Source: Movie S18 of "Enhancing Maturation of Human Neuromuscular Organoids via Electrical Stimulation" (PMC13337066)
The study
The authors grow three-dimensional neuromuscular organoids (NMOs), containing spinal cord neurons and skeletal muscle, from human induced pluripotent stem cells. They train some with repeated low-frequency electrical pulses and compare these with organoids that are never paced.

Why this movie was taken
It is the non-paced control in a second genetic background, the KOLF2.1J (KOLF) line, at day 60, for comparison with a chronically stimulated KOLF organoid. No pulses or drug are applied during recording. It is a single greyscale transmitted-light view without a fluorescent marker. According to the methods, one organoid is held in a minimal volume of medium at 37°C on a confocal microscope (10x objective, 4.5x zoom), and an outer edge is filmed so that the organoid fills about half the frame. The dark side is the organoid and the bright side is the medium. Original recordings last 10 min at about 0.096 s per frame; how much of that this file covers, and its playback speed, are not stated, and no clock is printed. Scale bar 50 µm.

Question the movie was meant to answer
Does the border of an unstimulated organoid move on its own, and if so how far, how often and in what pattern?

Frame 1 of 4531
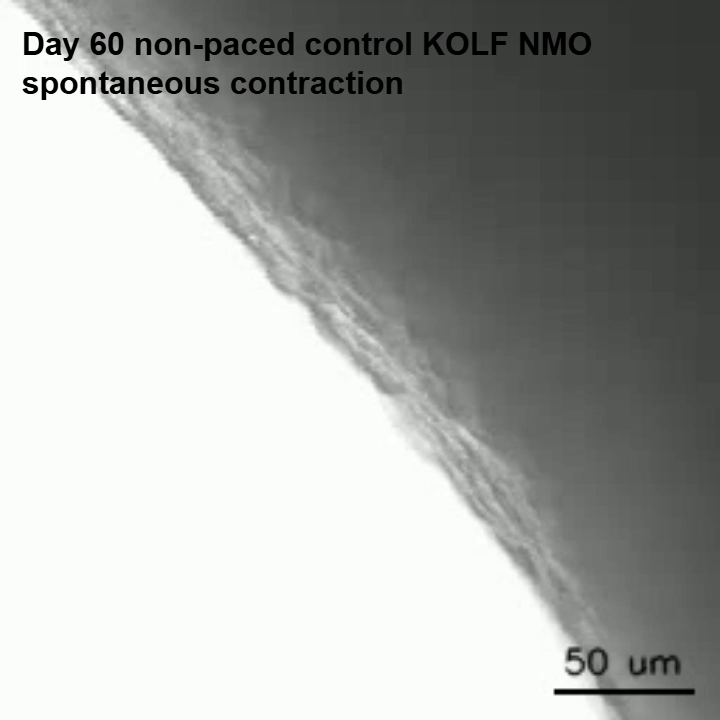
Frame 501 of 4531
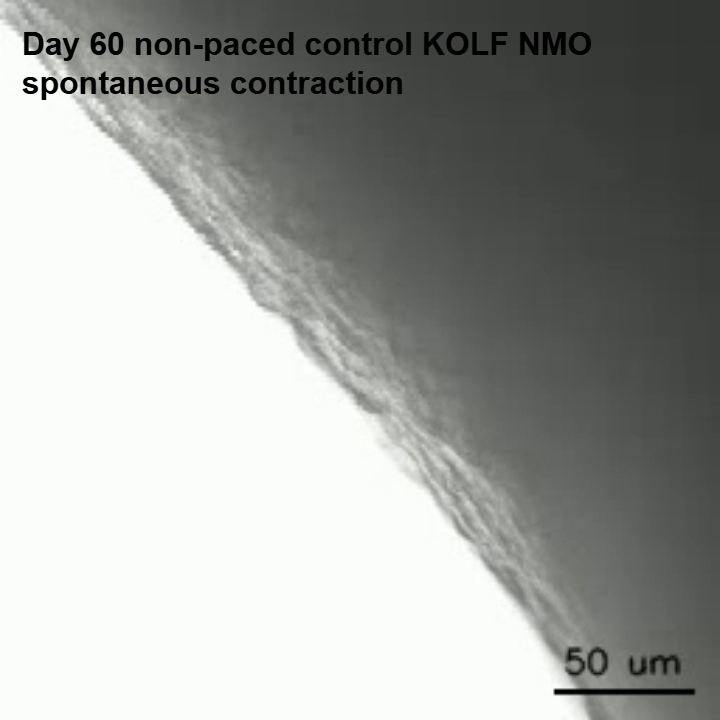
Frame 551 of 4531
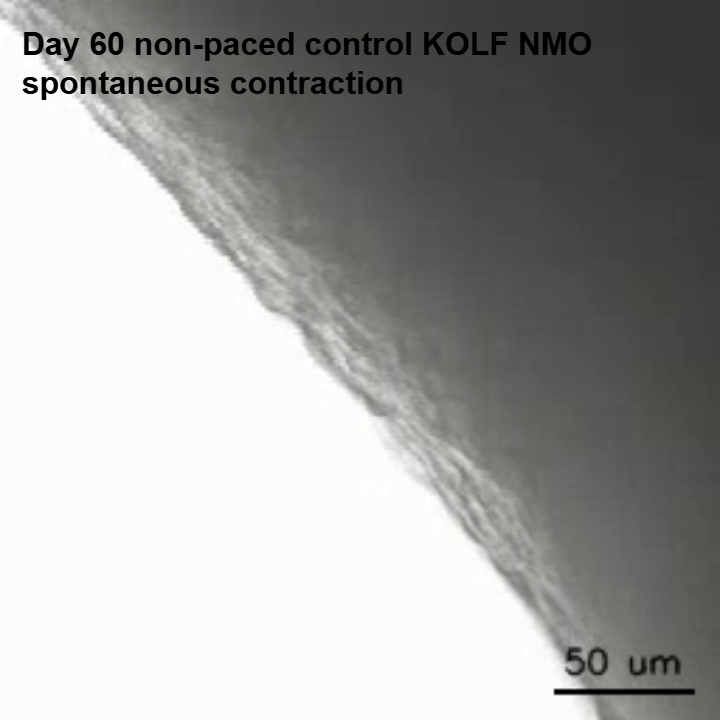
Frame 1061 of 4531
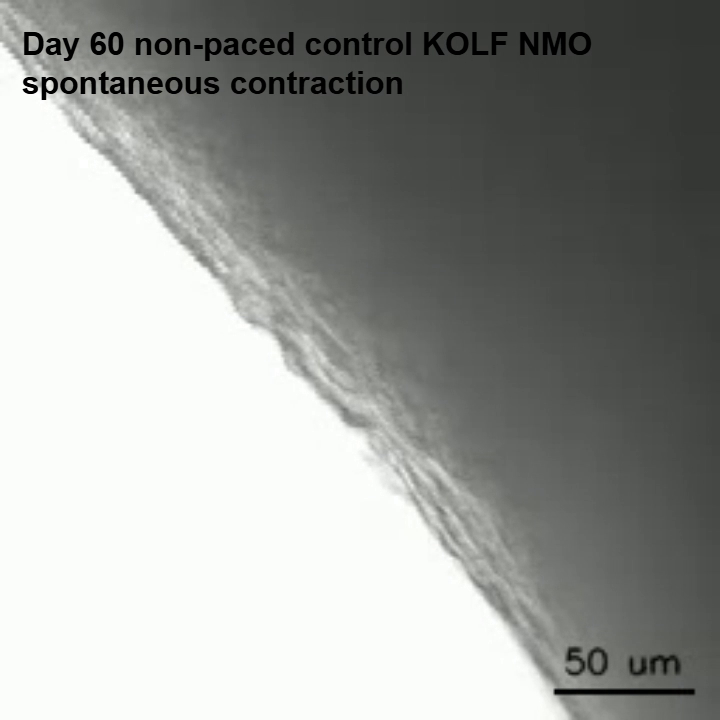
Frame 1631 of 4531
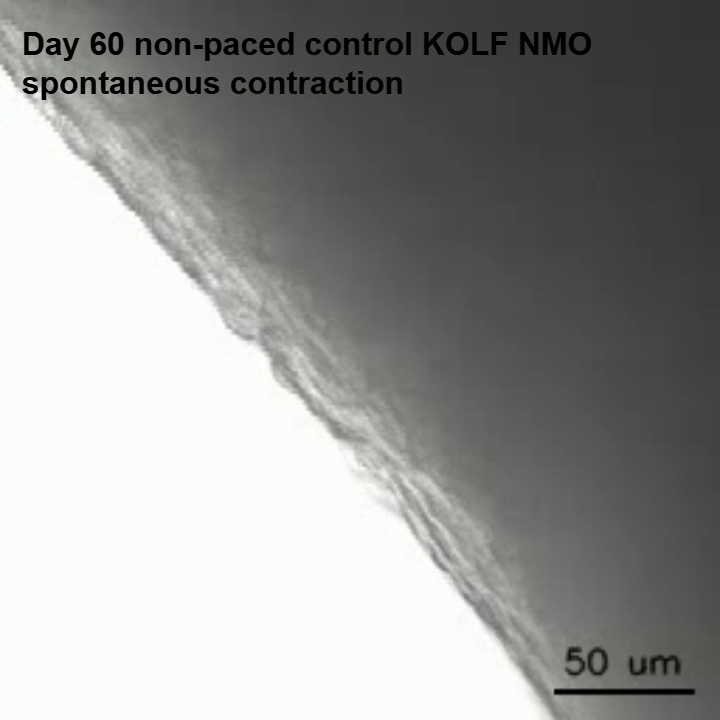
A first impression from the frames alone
Pull amplitude falls almost in proportion to the speed of the slow creep. From the notes, the pulls measure about 10, 5, 4 and 3 µm. The creep just before them runs at about 1.8, 1.0, 0.7 and 0.6 µm per 100 frames. The ratio therefore stays near 5–6 while both quantities fall about threefold. Inference: the organoid may be losing mechanical freedom as it settles or adheres, so the same muscle force would move the border less. The weakening would then be a change in mobility, not fatigue or lower recruitment. This matters for the study, because border displacement would then reflect time since mounting as well as muscle strength. Caution: there are only four rounded pairs, any two declining series correlate, and the pulls lie along a different axis from the creep.

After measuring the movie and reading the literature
Twitches shrink as one organoid settles, not others
In one unpaced organoid, four twitches shrank threefold in step with the slowing outward drift of its edge, but none of four other organoids kept that fixed proportion, so the match may well be two unrelated declines.

First, what could not be tested. No identical pulses with measurable creep, no anchored organoid, and no force, calcium or electrical record accompany this movie, so the cause of the weakening is open. S26, the one pulsed movie opened, has too little border creep at its magnification. Figure S10e could not be displayed.

What is seen. The first reader's numbers are right. In S18 four pulls measure 10.2, 4.9, 3.8 and 3.0 µm and the outward creep before them 1.75, 1.01, 0.71 and 0.55 µm per 100 frames; the ratio stays between 4.6 and 5.75 and survives a second choice of points. The pulls are not codec artefacts. But amplitude also follows plain frame number with r = -0.97, so any steady decline would nearly match.

Does it hold elsewhere? Outward creep slows in all five spontaneous recordings. A fixed proportion to the pulls is found in one of five. In two WTC controls pulls grow as creep slows: S12 1.23 to 1.51 µm while creep halves, S8 4.3 to 5.7 µm. In S13 two pulls fall 17-fold while creep falls less than twofold. The trained KOLF organoid S19 is mixed. Its five large pulls stay at 26-38 µm as outward creep falls from 1.1 to about zero, with slope 0.03 against full-vector creep. Yet sliding along the border persists, and with its three small pulls included the correlation is 0.48. S19 therefore argues against proportionality but does not exclude a loose link. These movies hold only 2-8 pulls each.

Within S18, pull size varies about 1.5-fold along the border where creep is nearly uniform. If drag had risen threefold, return should be slower (inference); fitted relaxation is 20, 20, 6 and 15 frames, coarse because of 8-frame sampling but not lengthening. That speaks against lost mobility through drag. Stiffer anchoring of this one organoid would give smaller, equally fast or faster pulls and remains possible (about 15-18%). Weaker drive, fewer fibres or incomplete recovery, as intervals shorten from 1200 to 1016 frames, are equally untested.

The source paper limits drift with minimal medium and removes it by de-trending; I found no text linking drift to pull size. PMC7190368, opened, measures contraction against a known spring, the design that would settle the matter.

Verdict: observation confirmed in one movie (four events); proportionality fails in four of four others, and the mobility explanation is not supported. The kept claim is modest: creep decelerates in five of five recordings, and displacement is not force.

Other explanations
1. Rising drag scales both motions. For: constant ratio in S18. Against: more drag should slow the return (inference), but fitted tau is 20, 20, 6, 15 frames; S12 and S8 go the other way. About 5%.
2. Stiffer anchoring in this organoid. For: predicts smaller pulls with equal or faster return, as seen; S19 with all eight pulls and S13 are not in conflict in sign. Against: proportionality is absent in 4 of 4 other movies; no tether seen in the frames viewed. About 18%.
3. Fatigue or synaptic depression (one form of the best explanation). For: intervals shorten from 1200 to 1016 frames as pulls weaken. Against: S19 gives large pulls about 230-260 frames apart without clear decline. Untested for lack of calcium, electrical or force data.
4. Focus or viewing geometry changes as the organoid rolls. For: border travels far, texture changes. Against: scores stay 0.98-0.99, inward and along-border parts fall together. About 5%.
5. Codec, splice or duplicate frames: rejected. About 2%.

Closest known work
Nearest, opened: PMC13337066 - same organoids and border readout, drift acknowledged and removed; differs in not comparing drift with pull size in text read. PMC7190368 (opened, passages): spinal cord-muscle robot; spontaneous contractions vary in frequency and magnitude, displacement converted to force by Hooke's law, i.e. the anchored design needed here; no creep comparison in passages read. PMC10730704 (opened, passages): adherent self-organising neuromuscular cultures with contraction imaging; no settling comparison seen. PMC8346474 (opened, passages): sensorimotor organoids, contraction sites and frequency counted; no drift-amplitude comparison seen. PMC5691206 (abstract only): cell aggregates spreading on adhesive substrates. Left as new: only a coincidence in one movie, plus the unquantified-in-text fact that creep decelerates in 5 of 5 recordings.

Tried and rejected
Threshold-area shift understated S18 amplitude because rim texture inflated border length; texture registration used instead. Cumulative tracking slipped in one of five windows and left the field in another; only two upper windows served the time courses, and their pre-pull creep (2.02, 1.41, 1.06, 0.76) is higher than direct registration. First relaxation script failed. In a check the search range was too small for the largest pulls: S19 magnitudes and S13's 45 µm were limited; the repeat with a wide range found no border hits and gives S19 26-38 µm, S13 50 µm. A check normal-only creep near zero in S19 made ratios meaningless, and a check used floored values; replaced by full vectors. My first draft called S19 decisive because creep stops; only the outward part stops, so that is withdrawn. The S8 frame-865 event moves outward by 1.1 µm and was left out. S26 (1 Hz pulses): local pulse ripple, rms by fifth, 0.16 to 0.11, 0.051 to 0.037 and 0.056 to 0.050 px, mostly dropping after the first fifth in two of three regions; slow border shift is under about 0.5 px, so creep is unmeasurable.

